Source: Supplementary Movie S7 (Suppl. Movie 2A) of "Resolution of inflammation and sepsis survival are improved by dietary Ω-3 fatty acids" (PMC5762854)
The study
The authors give mice lipid emulsions with or without added omega-3 fatty acids (fish oil), or vehicle, and test what these do during acute peritonitis and sepsis.

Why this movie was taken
It is part of the intravital microscopy of postcapillary venules in the cremaster muscle of living wild-type mice. Peritonitis was induced with zymosan A; this mouse (if 2A) had the omega-3-enriched emulsion, given 24 h before zymosan. Rhodamine-6G, injected intravenously, stains circulating leukocytes (greyscale, bright). Drawn overlays: red markers for rolling leukocytes, yellow for adherent ones; green lines with printed labels, length 53.78 µm and area 4980.64 µm². Single panel, described as a 20 s time-lapse; no clock, and the frame interval and time after zymosan are not given.

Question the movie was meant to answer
How do leukocytes behave in the venule under this treatment: how many roll, how fast, and how many adhere?

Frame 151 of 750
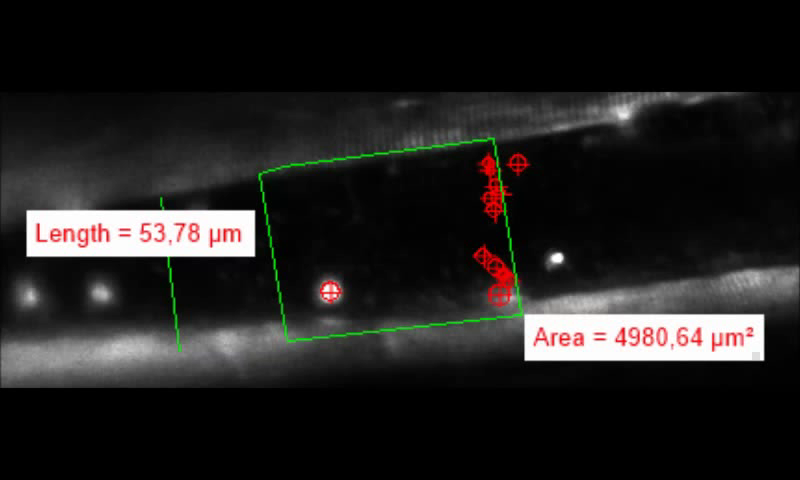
This is a postcapillary venule in living cremaster muscle, where leukocytes leave the blood during inflammation. The movie's title card names the omega-3-enriched emulsion, so this is the treated mouse. The drawn line probably measures the venule's width, about 54 µm, and striated muscle fibres run alongside. Rhodamine-6G marks the leukocytes, while the unlabelled red cells and plasma leave the lumen dark.

From other work, inflamed endothelium displays P- and E-selectin, whose short-lived bonds with leukocyte ligands such as PSGL-1 let cells roll under flow. Chemokines met on the wall then activate leukocyte integrins, which grip ICAM-1 and stop the cell before it crawls out. Fish-oil omega-3s could weaken either step, for instance by giving rise to resolvins, so the experiment asks how many cells roll, how fast, and how many arrest after zymosan.

At this moment the venule carries few leukocytes. Four rounded, well-separated cells lie in the half of the lumen nearer one wall, and only one is inside the measured segment, scored as rolling. No cell carries an adherence marker, and the endothelium is not lined with leukocytes. About ten rolling markers cluster at one end of the segment without a cell beneath them, so they cannot be counted as leukocytes present now. One frame cannot show which cells move or establish a treatment effect.

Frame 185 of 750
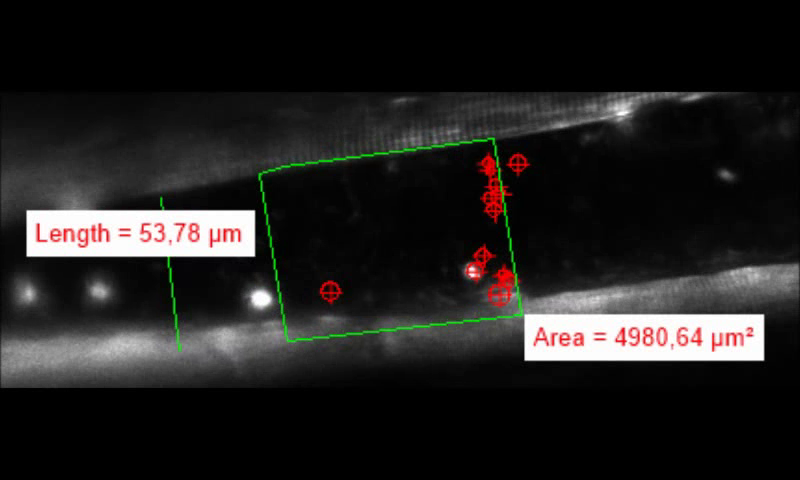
Selectin-type rolling is now directly visible. The marked leukocyte moves about 24 µm along the wall and leaves the measured segment, while another travels about 29 µm and enters at the opposite end. Both cells stay round and move in uneven steps, as expected when bonds form at the leading edge and break at the rear under flow. The images after the title card span 20 s, so they roll at about 21–25 µm/s, far below free flow: in other mouse cremaster venules, blood at the centreline moves at about 2 mm/s (PMC3203087). A dimmer third cell arrives upstream, nearer the other wall, but its bonding is uncertain.

The two leukocytes downstream of the segment barely move, so they are probably arrested, although they lie outside the counted area. The clustered markers lie on the side where cells enter, and one now follows the incoming cell, so they probably await later cells. Rolling without arrest inside the segment fits little integrin activation there, but cannot show a treatment effect.

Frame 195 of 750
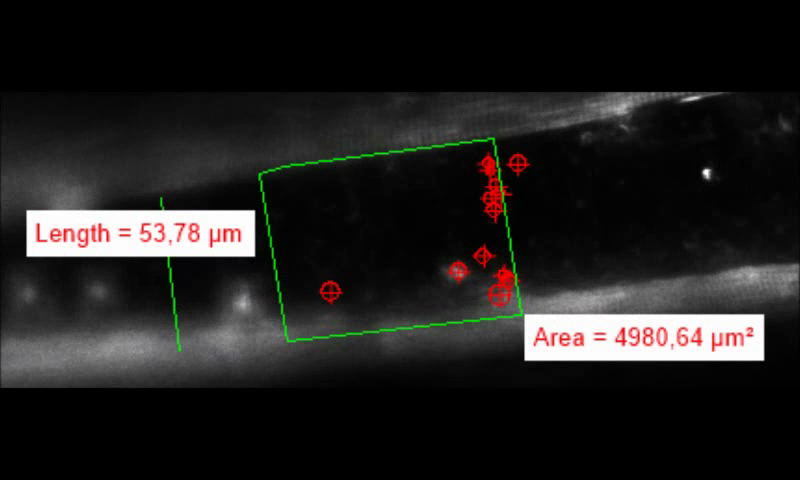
Selectin-type rolling continues, now probably in three leukocytes. The marked cell advances about 5 µm into the segment, the cell beyond its exit moves about 6–7 µm, and the upstream cell whose bonding was uncertain moves about 6 µm. All three travel at roughly 15–20 µm/s. The upstream cell lies near the middle of the lumen in projection, where free cells would normally be swept past much faster, so it is probably rolling on the venule's upper or lower wall. It sharpens while the other cells blur, which fits a focus drift across the vessel's depth rather than detachment or dye loss.

The two cells farther downstream stay in place while the rollers pass through the same venule, supporting integrin-mediated arrest, though slow crawling cannot be excluded over so short a time. No new cell stops, and none is marked adherent.

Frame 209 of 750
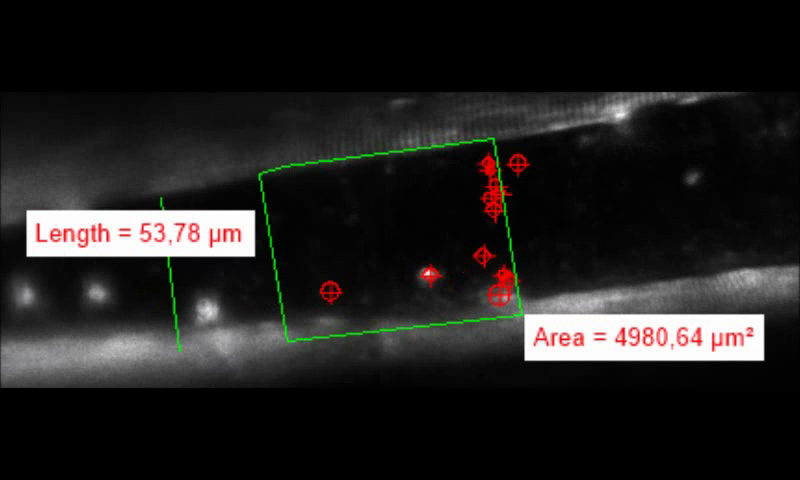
Rolling continues in all three leukocytes, but their speeds now diverge. The cell beyond the exit moves about 12 µm along the wall, the marked cell about 10 µm, and the upstream cell only about 5 µm, or roughly 25, 21 and 11 µm/s. The marked cell nearly pauses midway, then advances again. Such uneven travel fits varying numbers of selectin bonds carrying the load, perhaps with local differences in shear or selectin density. The last jump is partly tissue motion, since the two arrested cells also shift about 1 µm.

The upstream cell blurs as the others sharpen, reversing the earlier focus drift. This supports its rolling at a different depth, on the upper or lower wall. The two downstream cells sharpen with the nearby rollers, so they probably share a similar depth. They still hold position while those cells move, strengthening the case for integrin-mediated arrest. No roller stops for good, and none is marked adherent.

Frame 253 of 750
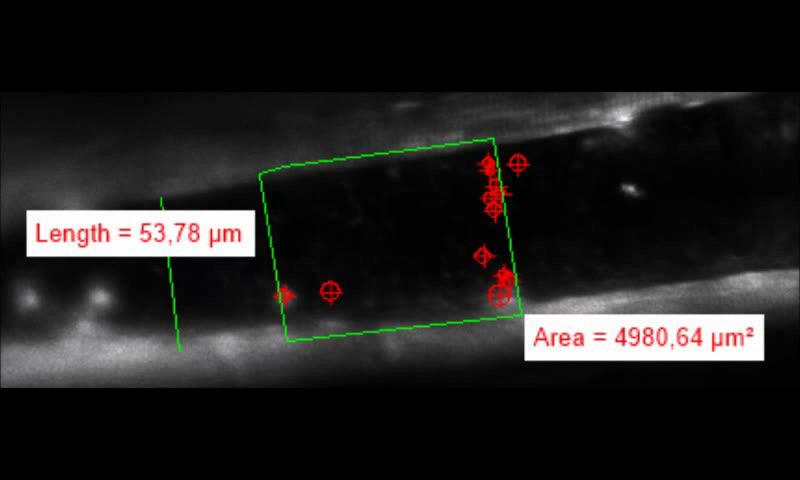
The marked leukocyte rolls to the exit edge of the measured segment, so its selectin bonds have delayed it without converting to arrest. Its path is about 49 µm, or some 33 µm/s, but it alternates fast advances near 60 µm/s with a stretch at only about 17 µm/s midway. This pattern fits bond clusters loading and then failing under flow. It fades near the exit, so its last positions rest mainly on the marker.

The roller ahead travels about 40 µm and passes the nearer arrested cell without dislodging it or stopping, contrasting weak rolling bonds with a grip that is probably integrin-mediated. It becomes diffuse while the arrested cells stay compact, so it probably follows the curved wall out of focus, weakening my earlier suggestion that they share a depth. This blur is not evidence of transmigration. The upstream cell covers about 22 µm (15 µm/s), still the slowest of the three. No roller clearly arrests.

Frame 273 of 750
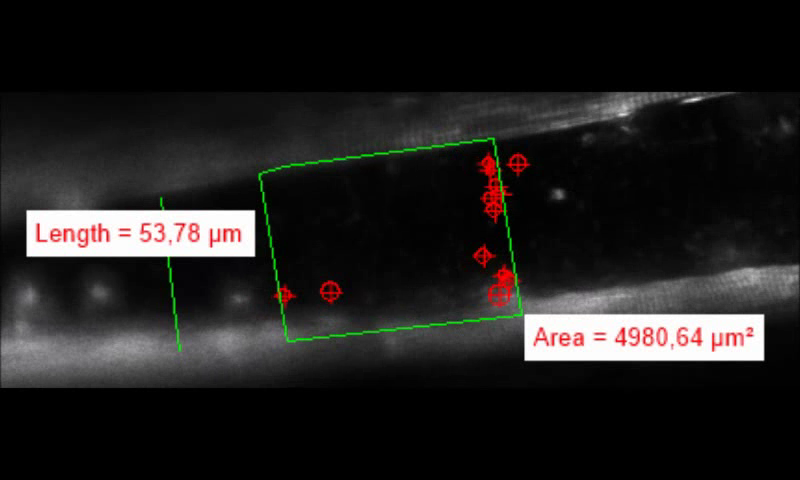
The slowest roller now breaks its pattern. Upstream of the segment, this leukocyte creeps about 10 µm with a near-stall, at some 18 µm/s, then covers about 14 µm in little more than a tenth of a second, near 100 µm/s. Its load-bearing selectin bonds probably failed almost together, letting flow carry it briefly. In other work, breaking a single load-bearing tether makes a rolling neutrophil jump forward (PMC4928115). It looks stretched just before the jump, which could reflect a tether under load or motion blur, and whether it rebinds is not yet visible.

The marked leukocyte reappears beyond the segment's exit, having moved about 16 µm (25 µm/s), so its fading was defocus rather than release, and it crossed without arresting. The diffuse roller ahead advances roughly 20 µm, past the nearer arrested cell and alongside the farther one, still without stopping. Those cells dim as the muscle striations sharpen, a focus shift, but hold position within 1–2 µm, again consistent with integrin-mediated arrest. A strongly defocused leukocyte also enters upstream, creeping nearer the wall along which the first cells rolled. No new arrest appears.

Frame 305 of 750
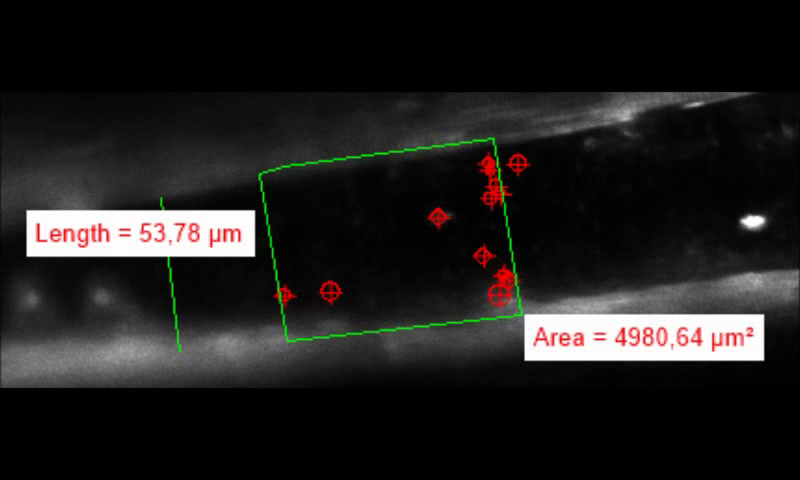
The slowest leukocyte has rebound and is rolling again, so its earlier surge was only a brief failure of its load-bearing selectin bonds. It covers about 42 µm (some 40 µm/s), faster than before. It rushes to the segment's entry edge, slows there to about 14 µm/s, then advances in uneven steps to a position well inside. It takes up a waiting rolling marker, supporting the idea that those mark later cells. Its faintness fits rolling at another depth.

A very bright leukocyte arrives upstream near mid-lumen. It first appears as a smear at the field's edge, so it comes in at over 100 µm/s, then becomes compact at once, which fits a free-flowing cell just caught by its first tethers, or one barely held.

The leukocyte that crossed earlier grows diffuse beyond the exit but keeps rolling, about 34 µm at some 32 µm/s, so it has left focus without arresting. The defocused cell upstream creeps on at little more than 10 µm/s. The two arrested cells shift together by 1–2 µm, probably tissue motion. No new arrest is visible.

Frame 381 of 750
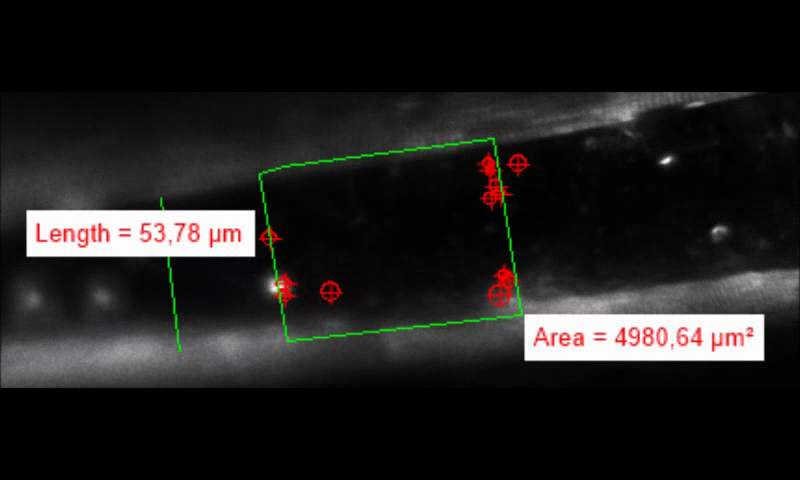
Rolling continues without new arrest, but the leukocytes now differ widely in how firmly they are held. The bright cell crosses the upstream lumen and the whole measured segment, about 166 µm at an average of some 65 µm/s. It alternates slower stretches near 20–35 µm/s with surges of 130–200, so it is not simply carried by the flow but loosely rolling. Its few selectin bonds probably fail together and re-form, and because it is round at several points and streaks only during surges, its elongation is mostly motion blur.

The formerly slowest leukocyte averages about 46 µm/s and leaves the segment, losing its hold rather than tightening it. Two new leukocytes enter upstream, one near the opposite wall rolling steadily at about 24 µm/s, the other at a similar pace but hesitating first. Their pace suggests more load-bearing bonds, or weaker local shear. The two arrested cells hold position, so firm adhesion persists only there.

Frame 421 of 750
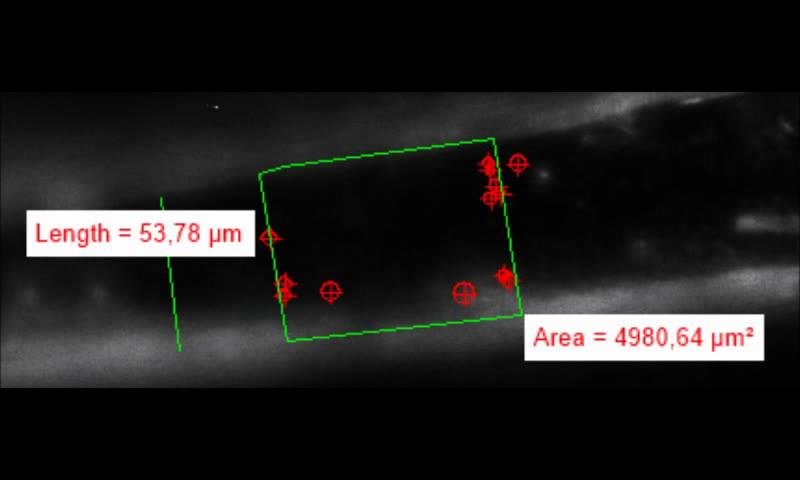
Selectin-type rolling continues, and the two newer upstream leukocytes behave differently. The cell near the opposite wall covers about 44 µm (33 µm/s), rising from about 28 to about 45 µm/s, so its earlier steadiness did not last. The other averages about 20 µm/s, nearly stalls, then advances about 12 µm in a third of a second. The arrested cells do not shift along the flow during these changes, so this is probably local bond failure and recapture rather than tissue motion.

A rolling marker starts into the segment near the lower wall, following the strongly defocused leukocyte that has been creeping down from upstream, now at roughly 20 µm/s. The bright cell speeds up past the exit and then disappears from one image to the next while still well visible. At its rolling speed it could not have left the field so fast, so it probably lost its last bonds and was released into the free stream.

A smear about 22 µm long appears upstream while other cells stay round, so it is probably a free-flowing leukocyte blurred by its speed. No new arrest appears.

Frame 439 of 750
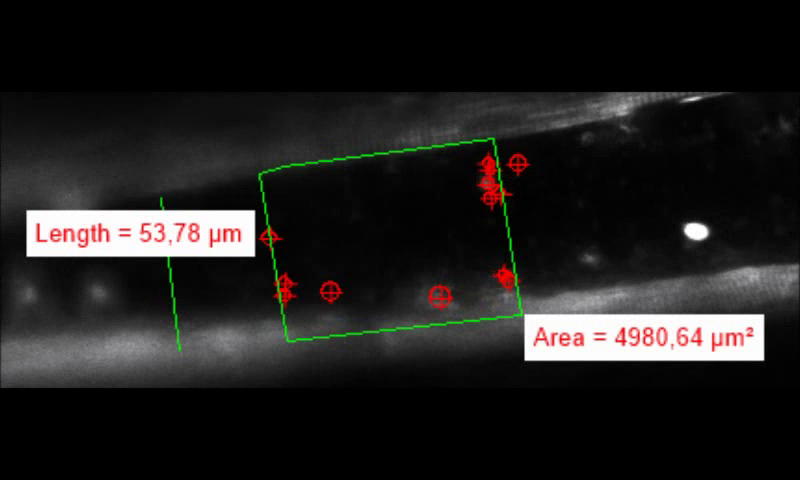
The venule now appears to capture a free-flowing leukocyte. The upstream smear from the last note is replaced almost at once by a compact, bright cell about 12 µm downstream on the same path, at the smear's leading end, implying well over 100 µm/s. That cell then slows to about 17 µm/s, advancing only about 7 µm in 0.4 s. Such abrupt braking fits a first tether, probably P-selectin binding PSGL-1, followed by enough bonds to hold it at rolling speed for half a second so far. The cell keeps creeping, so this is not arrest. Sharper focus adds to its brightness but cannot explain its slowing.

The two other upstream leukocytes roll unevenly at about 30 µm/s, and the one near the opposite wall reaches the segment's entry, where it takes up a waiting marker. The marked, defocused cell near the lower wall slows to about 14 µm/s, probably held by more bonds. The two arrested cells stay put, with no clear new arrest.

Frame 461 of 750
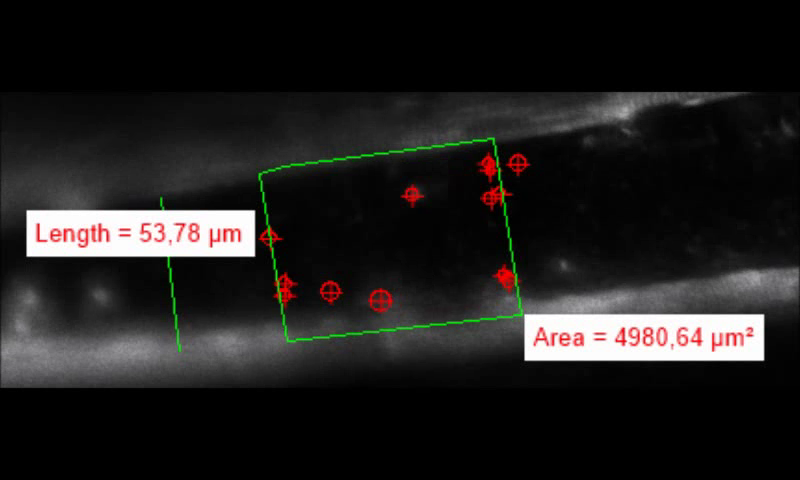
The freshly captured leukocyte loses its hold. It creeps about 6 µm at roughly 18 µm/s, then turns into a long streak that sweeps through the whole segment, over 200 µm in about a quarter of a second. That is close to 1 mm/s, a free-stream speed; centreline blood in other cremaster venules runs at about 2 mm/s (PMC3203087). Its capture had lasted about 0.9 s, so a few selectin tethers sustained rolling briefly and then probably failed together. A large, blurred leukocyte then sits at the downstream end of the field, beside the arrested cells and in line with the streak, for about 0.2 s before leaving. It is probably the same cell braked a second time on the wall.

The marked leukocyte nearer the opposite wall rolls at about 22 µm/s, then jumps about 16 µm in 0.2 s as it dims, suggesting another partial release. The defocused cell near the lower wall first slows, then quickens to about 35 µm/s. The third, still upstream, slows to about 13 µm/s, probably gaining load-bearing bonds.

The two downstream cells stay put, and no roller arrests: selectin contacts form and break without conversion to firm adhesion.

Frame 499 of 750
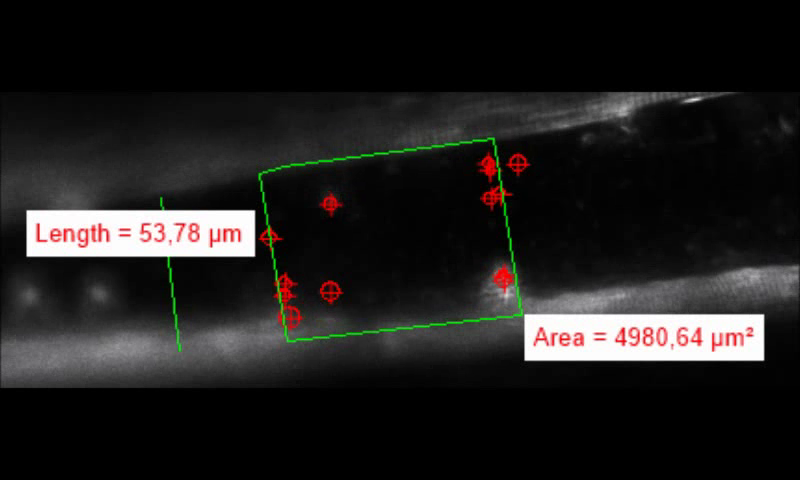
The leukocyte that surged in the last interval has regained its hold, so its dimming was not lasting release. Nearer the opposite wall, it covers about 28 µm at roughly 22 µm/s, probably on re-formed selectin bonds. The defocused cell by the lower wall rolls about 32 µm at a similar 25 µm/s and reaches the segment's exit.

Their brief shared quickenings and slowings mostly follow held images in the recording, so they do not show fluctuating shear. Averaged over longer stretches, both cells keep an even pace, which fits enough selectin bonds to smooth out single failures.

The slow upstream cell advances at about 17 µm/s, dims, then brightens into a fuzzy profile as it reaches the segment's entry and takes up a rolling marker. Its path is continuous, so this is one cell passing through focus. The two downstream cells hold position, and no roller clearly arrests.

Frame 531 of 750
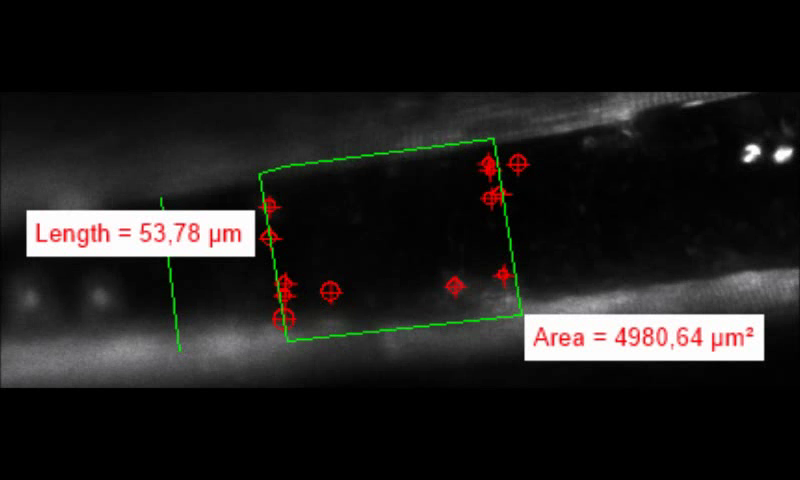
Two newly arrived leukocytes show rolling as rotation. Upstream, sharply focused nearer the opposite wall, the leader has lobed or horseshoe-shaped staining, and the follower is still a more compact bright body. In the leader, the pattern turns and changes outline as the cell advances about 10 µm, at some 19 µm/s, as expected if selectin bonds form at the front and release at the rear. The follower is about 11 µm behind. Neutrophils are likely from the lobed pattern and setting, but rhodamine-6G is not a specific nuclear stain and cannot settle identity.

The fuzzy leukocyte inside the segment fades but keeps a steady 16 µm/s. The marked one nearer the opposite wall rolls at an even 21 µm/s to the exit edge, where its final slowing rests mostly on a parked marker, so I would not call it arrest. The two downstream cells hold position.

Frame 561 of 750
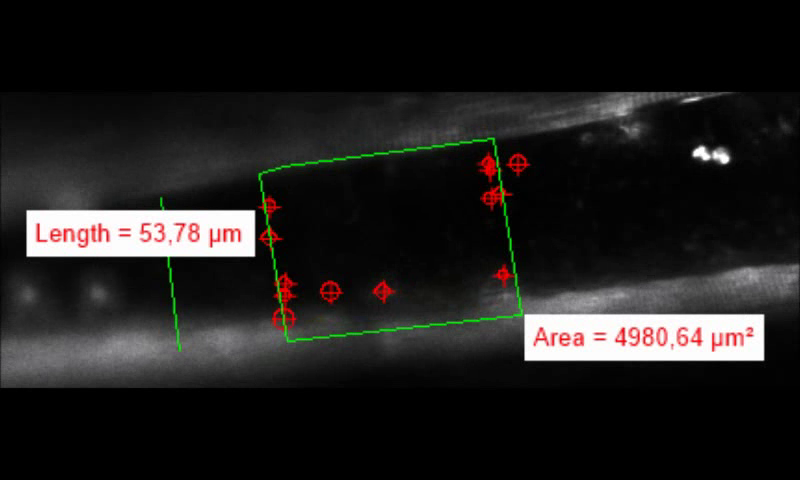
The two probable neutrophils keep rolling without arrest, and the follower closes on the leader. The leader advances about 17 µm and the follower about 21 µm in a second, so their centres close from about 11 to 7 µm, near touching. The follower probably carries fewer load-bearing selectin bonds. From other work, L-selectin on one neutrophil can bind PSGL-1 on another (PMC5437312), but proximity alone does not show that here. Lobes turn in the leader and now appear in the follower, extending the evidence for rotation.

Both start at about 23–27 µm/s, then slow together to about 12–16 µm/s. Neighbours this close share local flow and wall. The marked cell in the segment quickens to about 32 µm/s while they slow, so a venule-wide fall in shear is unlikely; local shear or denser selectin could hold the pair. That cell is faint and rests mainly on its marker.

The two arrested cells hold position, with no new arrest.

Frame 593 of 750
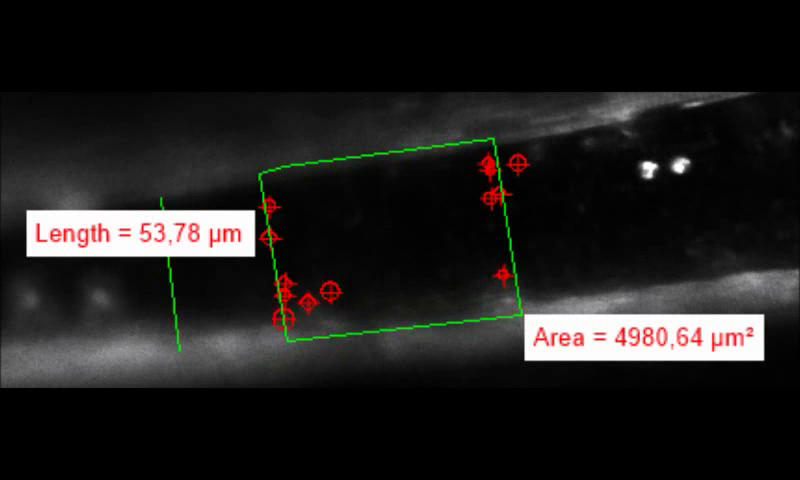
The two probable neutrophils touch and then part, so any bond between them was brief; their selectin-type rolling on the wall continues. They run in contact for about 0.7 s at a similar 12–14 µm/s. The leader then quickens to about 29 µm/s while the follower stays near 13, reopening the gap from about 5 to 11 µm. The leader probably lost load-bearing selectin bonds before the follower did. This weakens the idea of stable L-selectin–PSGL-1 binding between them, although a transient bond or simple collision remains possible. Their lobed staining keeps changing outline, consistent with rotation.

Another leukocyte, fainter and close to the opposite wall, rolls ahead of the pair and gathers speed from under 10 to about 50 µm/s. The marked cell in the segment also rises, from about 18 to 30 µm/s, and the pair quickens too, so all start slowly and accelerate together. That fits rising shear, on top of each cell's own bonds, though the marked cell is faint. The two arrested cells shift together by only 1–2 µm, probably with the tissue, and no roller arrests.

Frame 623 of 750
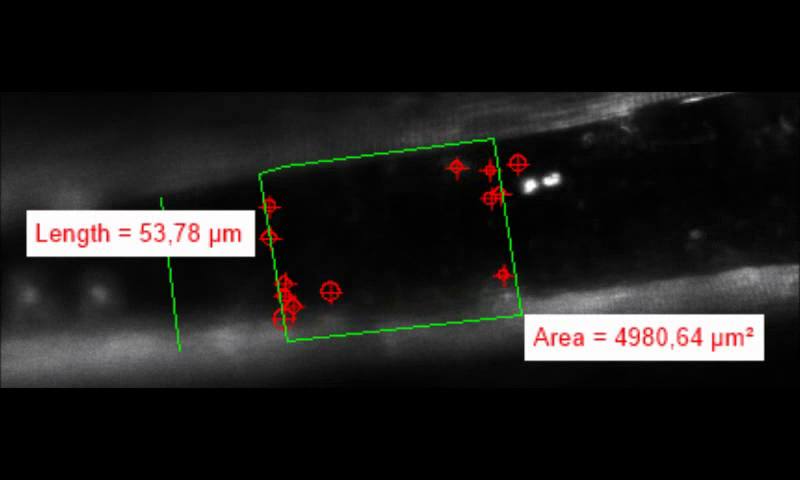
The two probable neutrophils now move as a pair and briefly lose the wall together. The follower closes the gap from 11 to about 7 µm, roughly one cell diameter. Both then slow to about 18 µm/s, before covering about 24 µm in some 0.15 s (at least 150 µm/s) to just short of the segment's entry, streaking as they go. Selectin bonds under both cells probably failed almost together.

Two other leukocytes keep their pace during that jump: a faint cell nearer the lower wall at about 35 µm/s, and the cell ahead of the pair nearer the opposite wall, which enters the segment at about 30 µm/s. So neither uneven frame timing nor a venule-wide flow surge explains it. The pair keeps its spacing throughout, so an L-selectin–PSGL-1 tether could have let one cell's release pull the other free. Local flow or a selectin-poor patch of endothelium could also release both.

Their turning lobes before the jump still fit rolling. The two arrested cells shift only about 1 µm, and no roller arrests.

